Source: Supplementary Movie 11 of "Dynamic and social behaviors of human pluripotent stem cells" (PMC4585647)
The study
The authors use non-invasive time-lapse imaging and cell tracking to follow human pluripotent stem cells, dissociated to single cells and replated, and test whether behaviour such as movement, division and distance to neighbours relates to cell fate, differentiation or karyotype.

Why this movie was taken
It belongs to the comparison of lines with normal and abnormal karyotypes. The cells are HUF43c5, a human induced pluripotent stem cell line with an extra chromosome 12 (trisomy 12), seeded at low density (1,500 cells/cm2) and, in the general protocol, kept in mTeSR1 medium changed every 24 h. Single greyscale transmitted-light panel; no fluorescent marker is shown. Imaged in a Nikon Biostation IM-Q incubator microscope. The printed clock runs from 0 to 5640 min (about 94 h); each distinct frame appears about twice, which implies about 20 min between distinct frames, although the methods state 10 min. No scale bar is given.

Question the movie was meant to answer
How do single cells of this trisomy 12 line survive, move, divide and behave towards their neighbours over about four days after seeding?

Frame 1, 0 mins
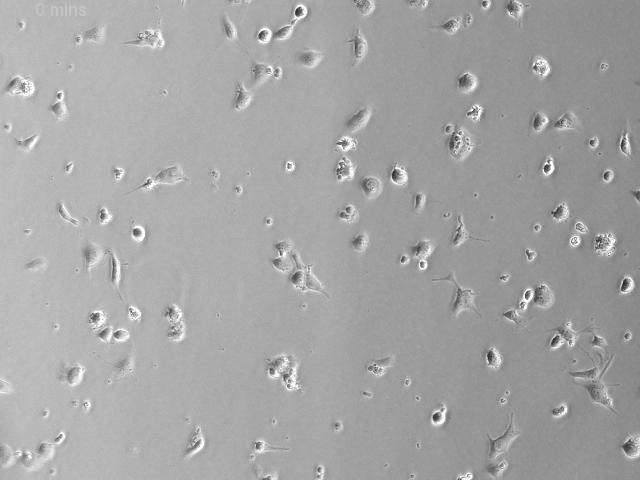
These are human induced pluripotent stem cells carrying a third chromosome 12, dissociated and replated sparsely. Such cells normally live in tight epithelial colonies held together by E-cadherin. In other work, losing those contacts drives Rho/ROCK-dependent actomyosin hypercontraction, blebbing and often apoptosis, so each isolated cell must grip the matrix through integrins, spread, and then divide or find neighbours to rebuild a colony. Chromosome 12 carries NANOG and the cell-cycle gene CCND2, and an extra copy is a recurrent culture-acquired change, thought to favour survival or proliferation. The movie tests how that plays out in single cells over four days.

At clock zero the population is already split, so attachment must have begun before recording. Some cells have flattened and send out long, thin protrusions, which shows adhesion and a working actin cytoskeleton. Others remain round and bright-edged, either not yet spread, rounded for mitosis, or failing; one frame cannot separate these. Several have knobbly, granular surfaces that suggest blebbing or apoptosis, and small bodies between them are probably fragments of dead cells. Most cells stand alone, with a few pairs and small clusters touching, but no compact colony exists yet. Whether those touching cells are sisters or chance neighbours is unknown.

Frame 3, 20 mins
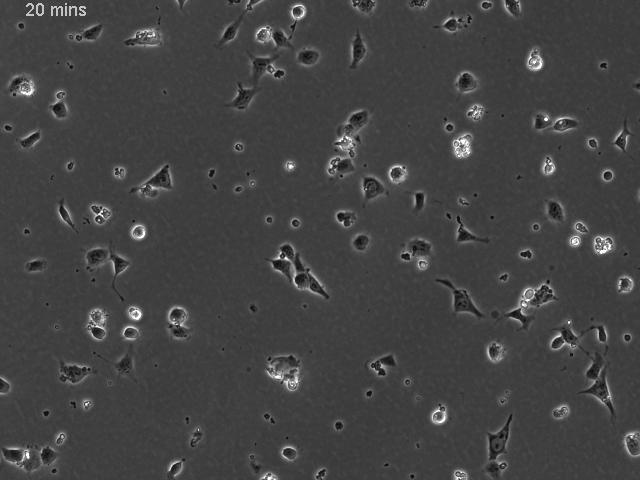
The isolated cells are remodelling their actin cortex within minutes, and the knobbly ones noted earlier now separate into at least two fates. On the right, one knobbly cell becomes smooth and round by 10 minutes, then a flatter oval by 20, so its blebbing was reversible. Near it, the broad, smooth-edged cell touching a small bright body does the reverse and becomes lumpy. Such cycling fits the unstable actomyosin contraction known in dissociated pluripotent cells, though myosin is not visible here.

Two other granular cells shrink into tight clusters of refractile spheres, which looks like apoptotic fragmentation and is probably irreversible. Blebbing alone therefore does not predict death.

Elsewhere, a rounded cell near the centre spreads into an angular shape, while other cells extend or reshape their protrusions, so adhesion is still being gained. No division is clear, and contacts remain loose. The overall darkening is a change in optics, not thickening or death.

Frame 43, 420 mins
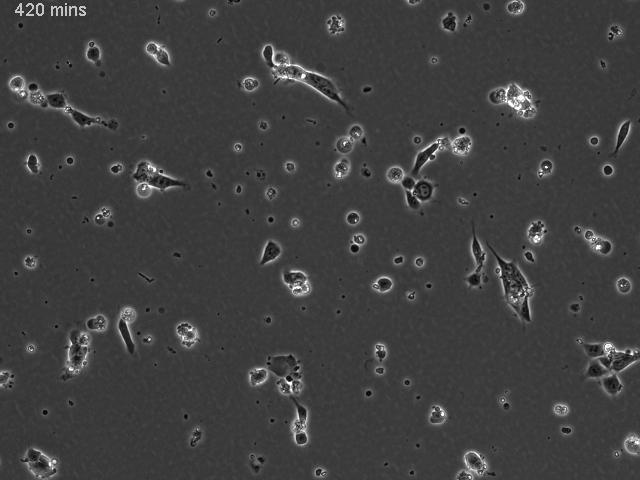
The surviving cells have moved from attachment to migration, contact-making and division, while many others remain unattached or die. Three cells divide in the first few hours. Near the middle, a broad cell touching a small bright sphere is round at 90 minutes, splits into two equal spheres at 130 and has two flat daughters by 150. An angular cell nearby withdraws its long processes, is round at 80–90, shows two daughters by 100 and adds both to the neighbouring group. At the lower right, the end cell of a chain rounds by 130, splits at 190 and respreads within 20 minutes. Many of these cells were probably already past S phase when plated. The broad cell that became lumpy earlier is not one of them: it smooths again by 70 minutes, so its blebbing was reversible.

Contacts are also reversible. To the left, two elongated cells link end to end, but the link snaps by 300 minutes as the upper one joins a cluster; that cluster compacts by 350, while the lower cell is left alone. An angular cell leaves the small central cluster, whose partner blebs, flattens again, then contracts repeatedly.

The granular cell right of centre settles into a rounded, speckled body that never respreads, supporting the earlier reading of death. Trisomy 12 evidently does not prevent losses; without a normal line here, any survival advantage cannot be judged.

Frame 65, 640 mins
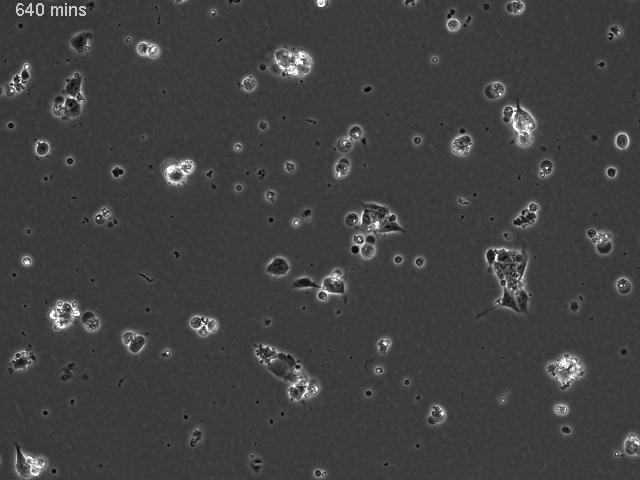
The survivors are now building multicellular groups that act as mechanical units. On the right, the slender cells join the larger group by 490 minutes, and a nearby spindle-shaped single cell probably joins by 530. The merged group reaches out long protrusions, then draws most of them in and compacts by 640. This fits protrusive traction giving way to cell-cell adhesion and shared actomyosin tension, probably through E-cadherin, which is not visible here.

Near the centre, an elongated cell leaves a granular, immobile body and joins its neighbours by 460. The group then crawls away, carrying a rounded, granular cell that it leaves beside other inert bodies by 570. That cell seems to be passive cargo, probably dead or dying.

Contact does not guarantee stability: the long upper group shortens into a blebbing mass, and the spread lower-right group collapses within the last 40 minutes. Since blebbing has reversed before, hypercontraction or early death both remain possible. No division is clear, so group growth here reflects merging.

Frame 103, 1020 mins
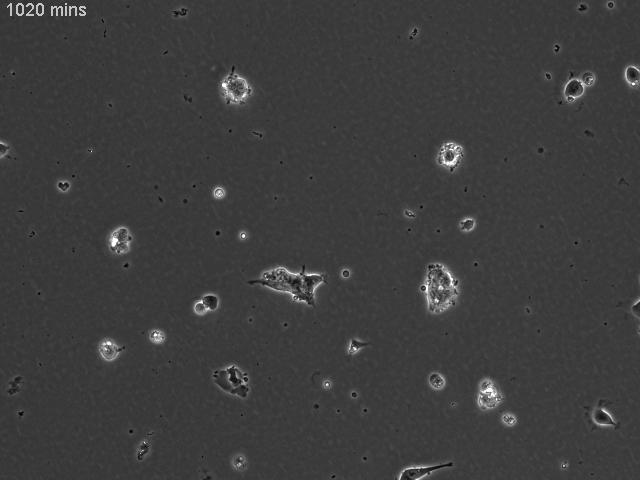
The living groups hold fast while most inert bodies leave, which separates anchored cells from the dead and unattached. In the single step from 1000 to 1010 minutes nearly all the rounded, speckled cells vanish and everything fixed to the dish shifts together. This is most likely a medium change that displaced the dish and rinsed off weakly held cells, not a sudden wave of death. Earlier crowding therefore overstated the viable population.

A flat single cell near the centre divides. It rounds smoothly by 730 minutes, stays a bright sphere until 790, and is two equal spheres at 800. Both daughters bleb hard from 820, yet lie flat side by side by 960, so vigorous blebbing after division is survivable.

The central group merges by 960 minutes with the smaller one below it, and by 1020 forms one elongated group with protrusions at both ends. The lower-right group that collapsed by 640 minutes re-extends by 700, rounds and blebs, then sends out protrusions again by 960, so that was reversible contraction, probably actomyosin-driven. By contrast, the lowest central group ends by about 800 as immobile spheres around a thin, flat patch. The rinse removes the spheres and leaves the patch stuck down, so it is probably the spread remnant of dead cells.

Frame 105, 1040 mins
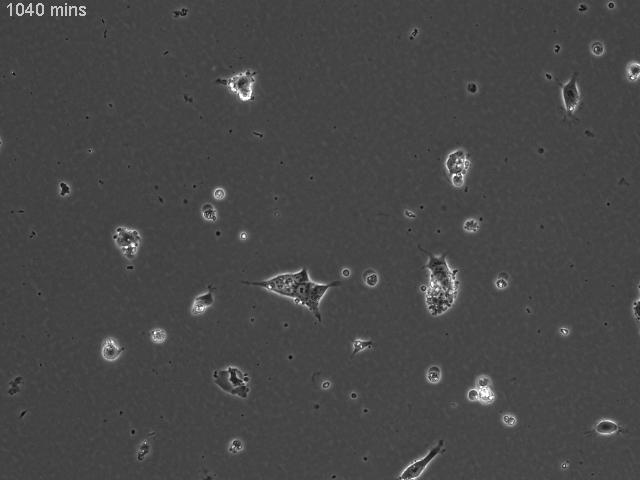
The anchored cells are rebuilding protrusions and polarity, probably recovering from the disturbance of the presumed medium change. The central group smooths its lumpy edge and pulls into a flat, angular sheet with longer protrusions at its corners, which suggests actin-driven spreading against shared tension. The larger group to its right blebs all round at 1030 minutes, then by 1040 sends a flat, spiky front from one end while the other still blebs. Protrusion and cortical contraction can thus coexist in one group, perhaps through local Rac and Rho differences. At upper right, a round cell turns knobbly, then spreads into a spindle within 20 minutes.

The single cell at lower right instead retracts to a smooth oval with fine processes at its ends. This may be early mitotic rounding, but contraction would look similar.

Several round bodies newly appear on bare substrate, and blurred, ringed bodies at 1030 minutes suggest suspended material settling. This supports rinsing rather than sudden death.

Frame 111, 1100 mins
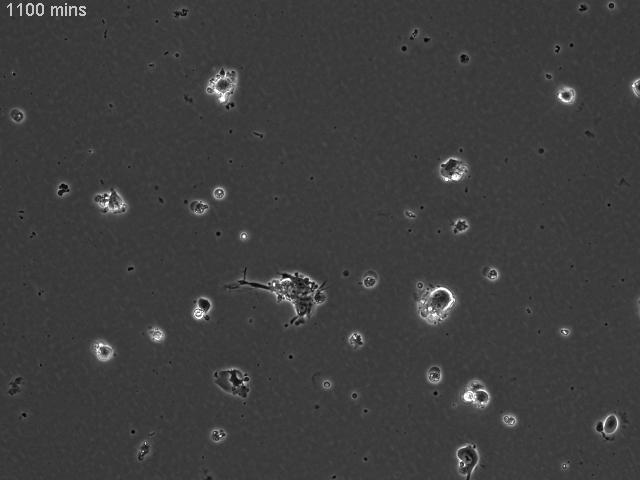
The spread cells are swinging back into contraction, so the re-spreading I read as recovery at 1040 minutes was only one phase of a cycle. The central group draws in its corners on one side by 1060 minutes and blebs over most of its body by 1080, yet keeps a long, branching process opposite, so part of it still grips the matrix. The larger group beside it pulls in its spiky front by 1070 and rounds into a blebbing mass, and the upper-right spindle cell rounds too. Rising cortical actomyosin tension would explain this, though stress from the recent disturbance or early death remains possible.

Blebbing cells are not all inert: the left-hand one travels steadily while nearby debris stays put, perhaps by bleb-assisted crawling. A small speckled cell above the larger group stretches into a spindle from 1050, then turns knobbly, so it was alive.

The lower-right cell rounds brightly at 1050–1070, then becomes oval beside a much smaller body; without matched daughters, division is unproven.

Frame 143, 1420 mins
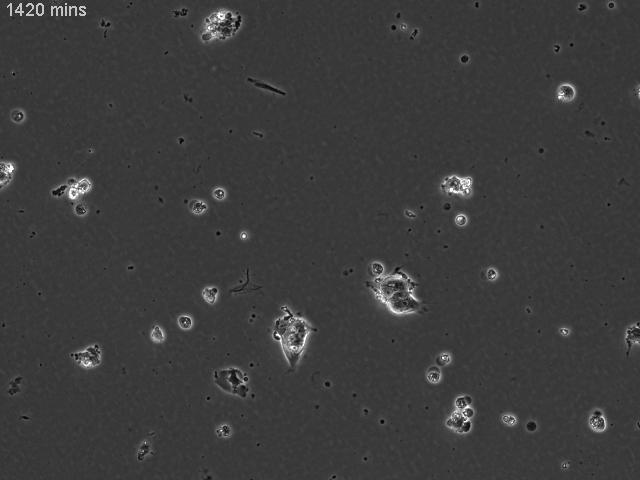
The two largest groups swing repeatedly between spreading and blebbing within an hour or two, so the early death I left open at 1100 minutes is unlikely for them. The central group crawls off by 1150, leaving a thin branched trace where its long process lay, probably membrane and retraction fibres torn off where adhesion held. At 1260 it opens into a rounded part flanked by two flat, angular cells, showing that it contains several cells. It is one smooth-edged body by 1310, blebs all round at 1340 and is elongated again at 1370. The larger group is spread and spiky at 1240, blebbing at 1260, spread at 1310, blebbing at 1340 and a spindle at 1370. In other work such dynamic blebbing of pluripotent cells depends on myosin II and differs from apoptotic blebbing [PMC6414319].

Smaller units fare worse. The small spindle above the larger group is a bright, inert sphere by 1260, and the travelling left-hand cell breaks into refractile bodies. A small pair below and to the left, probably the daughters of the division at 800 minutes, ends as one inert sphere and one that wanders, then fragments by 1280. In other work, early death of both daughters is common in normal human embryonic stem cells and less so in adapted lines [PMC4110749]. No new division is clear.

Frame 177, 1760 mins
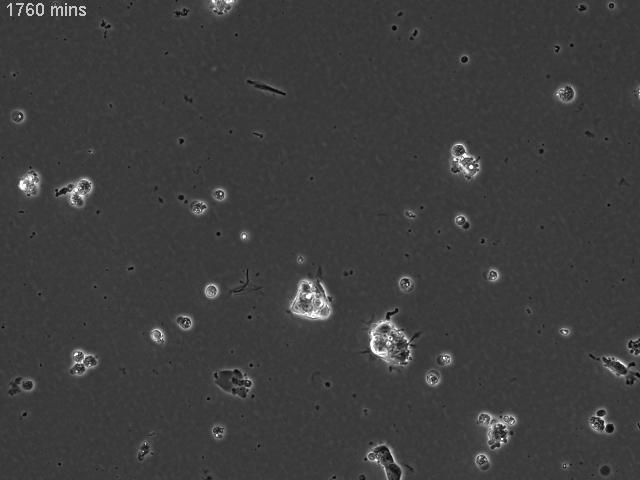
The two largest groups keep cycling between traction and contraction, and they pass close by without merging. The central group extends a process toward its neighbour by 1480 minutes and stretches at both ends by 1530. By 1590 it has a rounded, blebbing front and a long tail, which it then draws in. At 1760 its edge is smooth and bright internal outlines suggest tightly apposed cells, consistent with cadherin-supported compaction. The larger group alternates between spindle, blebbing and spiky forms as it migrates away. Protrusions may not have touched long enough for junctions to form, so proximity alone does not ensure aggregation.

The round body beside the larger group shifts with it until about 1590, then stays behind, as expected of passive cargo. The lower-right cluster also travels while blebbing, so at least part of it is alive. By contrast, the knobbly left-hand cluster resolves into three immobile spheres by 1590, probably dying. New cells crawl in at the edges, but no division is clear.

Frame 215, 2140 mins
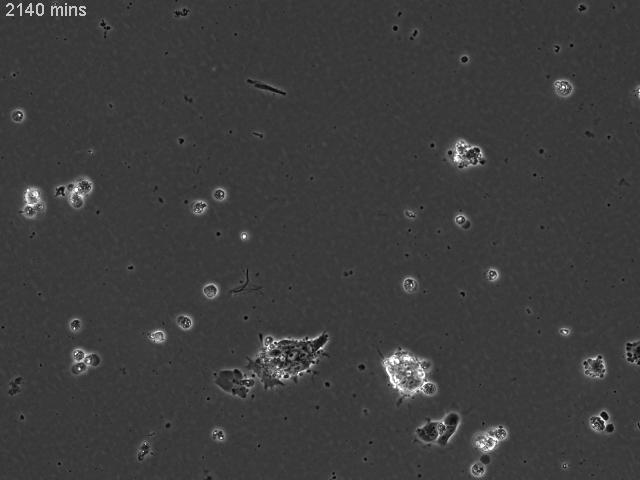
The central group breaks its compaction and becomes a broad, travelling sheet, while its larger neighbour stays contractile, so actomyosin tension is regulated separately in each group. The central group blebs all round at 1820 minutes, smooths into an oval by 1890, then extends a flat front away from its neighbour by 1950. It widens this fan by 2010 and by 2140 is low and spiky-edged, probably because actin-driven traction now outweighs cortical contraction. It reaches the flat, stationary patch left after the first rinse; whether it adheres there is unclear. The larger group blebs throughout, drifts, and ends compact against a speckled round body.

At the far right, the spindle cell very probably divides, slowly. It rounds by 1820 minutes and stays a smooth sphere until 1950, pinches in two at 1960, and shows two similar blebbing halves at 1970 and two angular, linked cells at 1990. Over two hours of rounding may mean a delayed mitosis. The pair then draws together into one knobbly mass by 2090, and neither daughter settles.

A lower unit crawls in, contracts, blebs and opens into two flat lobes beside a small rounded body. An internal boundary is already visible by 1890, so separation of existing partners is likelier than a new division.

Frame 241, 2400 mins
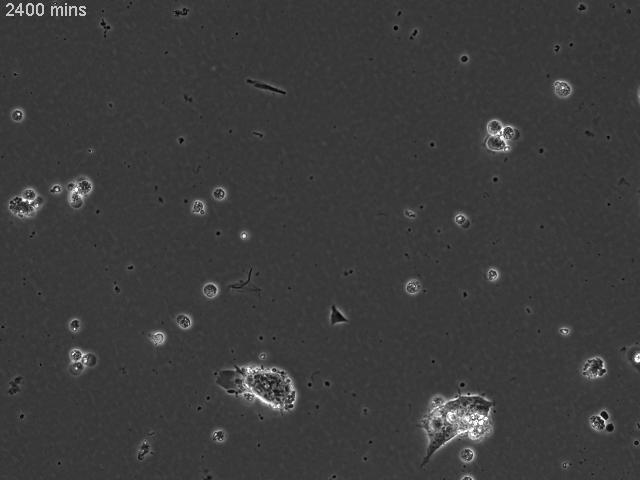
The larger group is growing by capturing neighbours, while the central group shows what happens when contraction outpulls adhesion. The larger group smooths into a bright, rounded mass by 2180 minutes, then respreads and joins the two-lobed flat unit by 2230. A long process reaches out by 2270 and shortens after 2310. By 2400 the group has also taken in much of the bright lower-right cluster. Without a visible division, aggregation explains this growth; cadherin junctions probably hold it.

The central group stretches a process with a splayed foot by 2230. The link to the foot is thin at 2250, and by 2270 the process has withdrawn, leaving a small, flat, angular body where the foot gripped. This is probably a torn-off fragment of cytoplasm, perhaps without a nucleus. It still changes shape through 2400, suggesting an active cytoskeleton, though a small separated cell is possible. The group then contracts and blebs while its edge stays on the flat patch. That patch has not moved since the first rinse, so it is more likely an inert foothold than a living partner.

At upper right, the blebbing cluster travels and resolves into smooth spheres, either rounded cells or early fragmentation.

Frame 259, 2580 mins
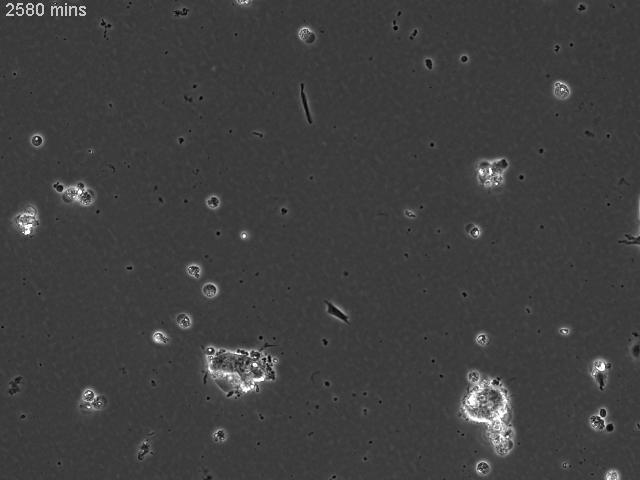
The anchored groups come through a second disturbance still gripping the matrix. Between 2410 and 2430 minutes several round bodies are displaced and the torn trace above the central group is swept away, about 24 hours after the first such event, which strengthens the medium-change reading.

The central group then puts out thin spikes at both ends while blebbing. From about 2490 it stretches partly across the flat patch, then shortens into a block by 2580. The patch stays put beneath it, so the group is crawling over an inert remnant rather than recruiting a neighbour. The larger group fans out, forms a spindle by 2460, blebs by 2520 and rounds by 2580. Its bright spheres now trail outside the rounded mass, so I overstated their incorporation at 2400: they are attached, perhaps dying cells sorted out by tension.

The small flat body slowly narrows into a spindle, so its cytoskeleton remains active some five hours after separation. The upper-right cluster sends out angular lobes by 2430, and the granular far-right unit extends a tail by 2580, weakening the case that either was wholly apoptotic. No division is clear.

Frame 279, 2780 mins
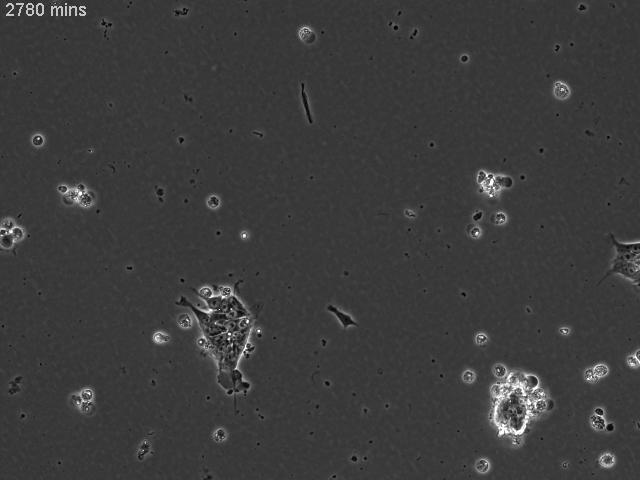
The central group swings from contraction to collective spreading, while the larger group stays contractile and sorts its bright spheres to one side. The central group rounds by 2650 minutes, elongates, then opens by 2780 into an angular sheet showing many internal outlines, so it is a small multicellular colony. Two previously stationary round bodies now ride its leading edge, probably swept up passively. As it advances it uncovers the flat patch, still in its old place; the colony's trailing edge holds on there, but the lobed outline belongs to the patch, not to the colony.

The larger group's trailing spheres swing around its flank by 2680 and remain clustered beside the smooth-edged core. They are attached, but probably excluded as dying or poorly adhesive cells. The upper-right cluster similarly leaves a rounded body behind by 2780.

The granular far-right unit spreads at 2610–2620, contracts, then becomes two immobile granular spheres by 2680. These are probably the two daughters from the division at 1960 minutes, now dying about 12 hours later. Meanwhile a flat, multicellular sheet advances in from the right edge. The small flat body still reshapes over eight hours after separating, making a small viable cell more plausible than I first suggested.

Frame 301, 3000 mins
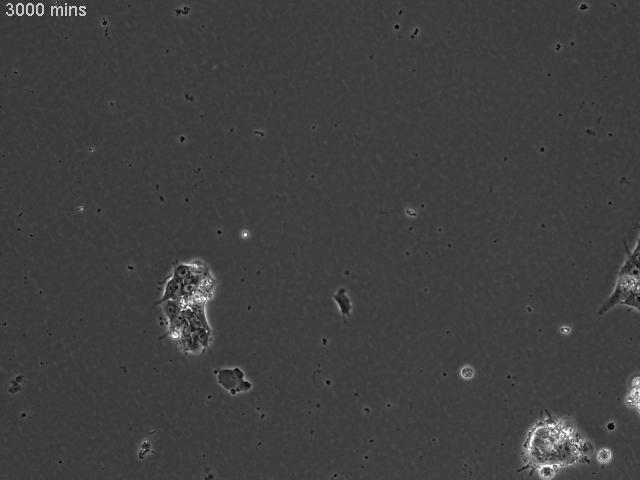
Between 2980 and 2990 minutes, another disturbance, probably a fluid exchange, separates anchored cells from loose ones. Nearly all the rounded bodies vanish while small specks on the substrate stay put. It comes only about nine and a half hours after the last event, so the 24-hour spacing I used for the medium-change reading does not hold. The upper-right cluster is lost too: whatever life it retained, its grip was weak.

The larger group is ringed by spheres from 2850, then loses most of them in the same step, revealing a spiky-edged, adherent core. This supports loose, probably dying cells having been pushed outside it.

Before that, the central group stretches its rear into a neck over the flat patch, pulls free by 2950 and compacts. The patch neither moves nor recoils when the neck lets go, as expected of an inert remnant that merely gave the rear a hold. Traction at the front therefore outpulled that contact without tearing the colony.

The right-edge sheet retracts, then re-extends a pointed process. The small flat body still reshapes. No division is clear.

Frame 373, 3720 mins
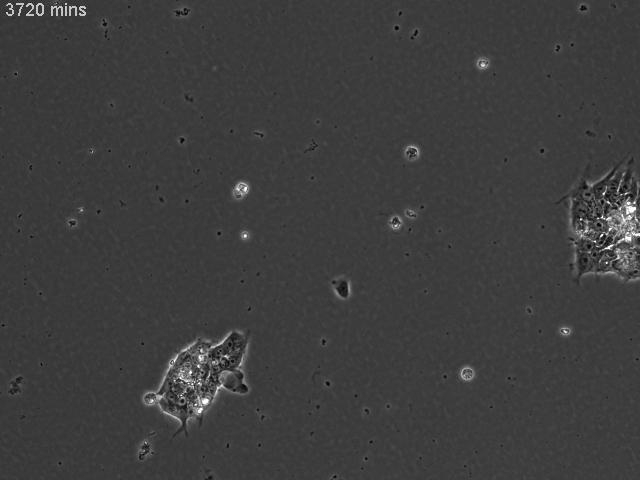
The central group now behaves as a cohesive, migrating colony, changing shape repeatedly without coming apart. It flattens by 3120 minutes, showing many cells with visible nuclei, then narrows by 3240 and bends by 3360. It next extends a flat front back toward the flat patch it had crossed before, touching it by 3480 and wrapping against it by 3720. Shared junctional tension, probably cadherin-based, would keep the cells together while leading cells pull on the matrix.

The patch keeps the same place and lobed outline until the colony reaches it, consistent with a dead, adherent remnant rather than an active cell. The small flat body behaves quite differently: it keeps reshaping about 24 hours after separating, wanders out and back by about its own length between 3440 and 3600 minutes, and becomes compact. It does not divide.

Rounded cells at the colony margin could be mitotic or extruded; no daughter pair is clear. The right-edge sheet retreats, then advances as a large, spiky colony with piled-up or contracted cells inside. Its apparent growth is partly entry into view, while the larger group crawls out of view.

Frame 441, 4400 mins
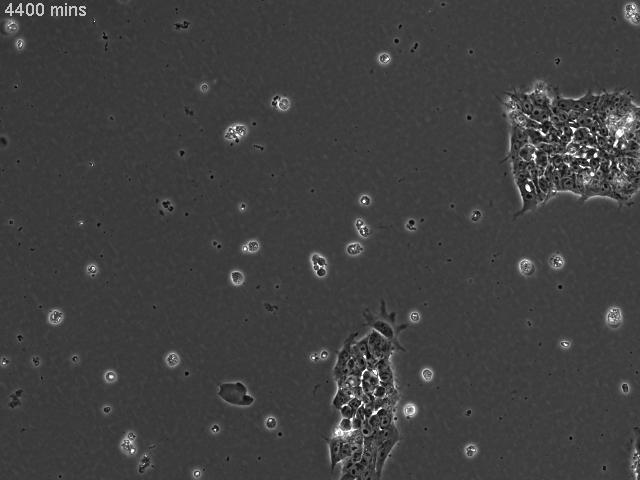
The central colony is now pulling hard enough to crawl right across the flat patch. It covers the patch by about 3900 minutes, uncovers it on its far side from 3960–3990, and lets go between 4140 and 4170. The patch stays put but loses its small side lobes and comes out as a smooth oval, as if the passing cells had scraped loose material from a dead remnant. The wrapping I saw at 3720 was therefore passage, not lasting adhesion.

The colony then spreads into a sheet with visible nuclei and narrows. By 4400 a spiky, fan-shaped cell still grips at one end while the body extends out of view, probably under shared tension.

The small flat body changes rhythm but does not yet die. It blebs into a knobbly cluster at 4060–4100, flattens by 4130, blebs by 4190, flattens at 4230, 4250 and 4310, and is knobbly at 4400. Such rapid cycles need a working cortex, so its earlier blebbing was dynamic, not terminal.

The right-edge colony moves further in, its edge drawn into arcs between anchored corners. Between 4270 and 4290 the dish shifts slightly and many round bodies appear on bare substrate, suggesting another medium change. No division is clear.

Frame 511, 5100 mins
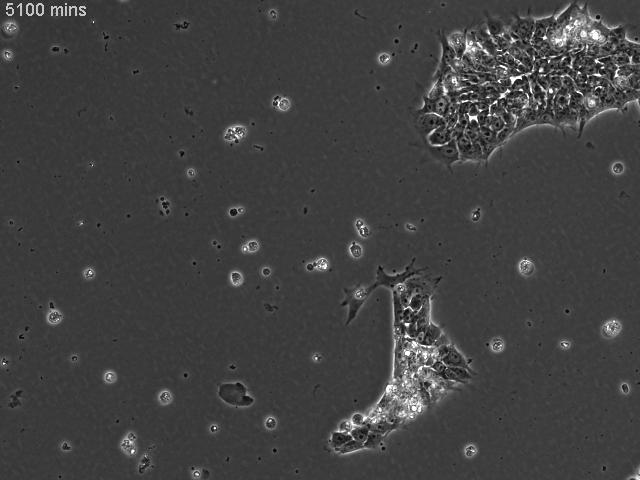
The central colony's leading cell lets go, rejoins and then divides at the front. The spiky, fan-shaped cell is tethered by a thin link until 4570 minutes, stands alone at 4580–4600, and is in contact again by about 4610–4630. It withdraws its fan between 4800 and 4860, is a bright sphere at 4870–4880, and is two-lobed at 4890. Two spiky daughters spread from 4900, part by 4940–4950 and touch again by 4980. The slender bridge at 5100 is therefore a re-formed contact, not a lingering midbody. This order is mitotic rounding, cleavage and respreading.

Behind them, the colony narrows into a neck, then stretches its rear into a thin strand by 4870. By 5100 the rear has come into view still attached, so junctions hold under traction. The long, smooth concave edge suggests a shared contractile actin bundle; in other work, pluripotent colonies are bordered by an actin fence joining large adhesions [PMC6802214]. Bright, granular cells accumulate mid-colony from 4750, probably piled up by contraction, though some may be dying or extruded.

The small flat body finally rounds into a bright, granular sphere by 4450 and does not respread, probably dead. The right-edge colony advances with spiked corners, but partial entry into view still prevents measuring its growth.

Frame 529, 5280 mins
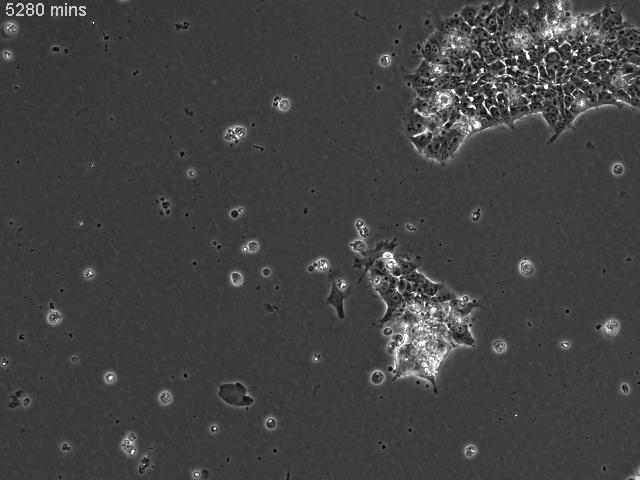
The central colony's rear loses its grip and recoils, showing how much tension its cells share. The rear shortens gradually until 5220 minutes, with the concave edge still smooth. By 5250 it has pulled in abruptly to a bright, blebbing mass and the arc has broken up, as expected if releasing an anchor unloaded a contractile edge. By 5280 that end has regained spiked corners, so the collapse was reversible, probably an actomyosin surge followed by new adhesion. A rounded body carried with the rear is dropped beside it.

At the front, the outer of the two flat cells stays linked through 5250 but stands alone by 5280. If these are daughters, one has now left the colony, so colony cohesion has limits; the link's earlier broadening favours a cell-cell contact over a lingering midbody. Bright spheres at the tip from 5220 could be blebs or a dying cell.

The right-edge colony extends and withdraws corner spikes, while bright, piled-up or dying cells increase near its margin.

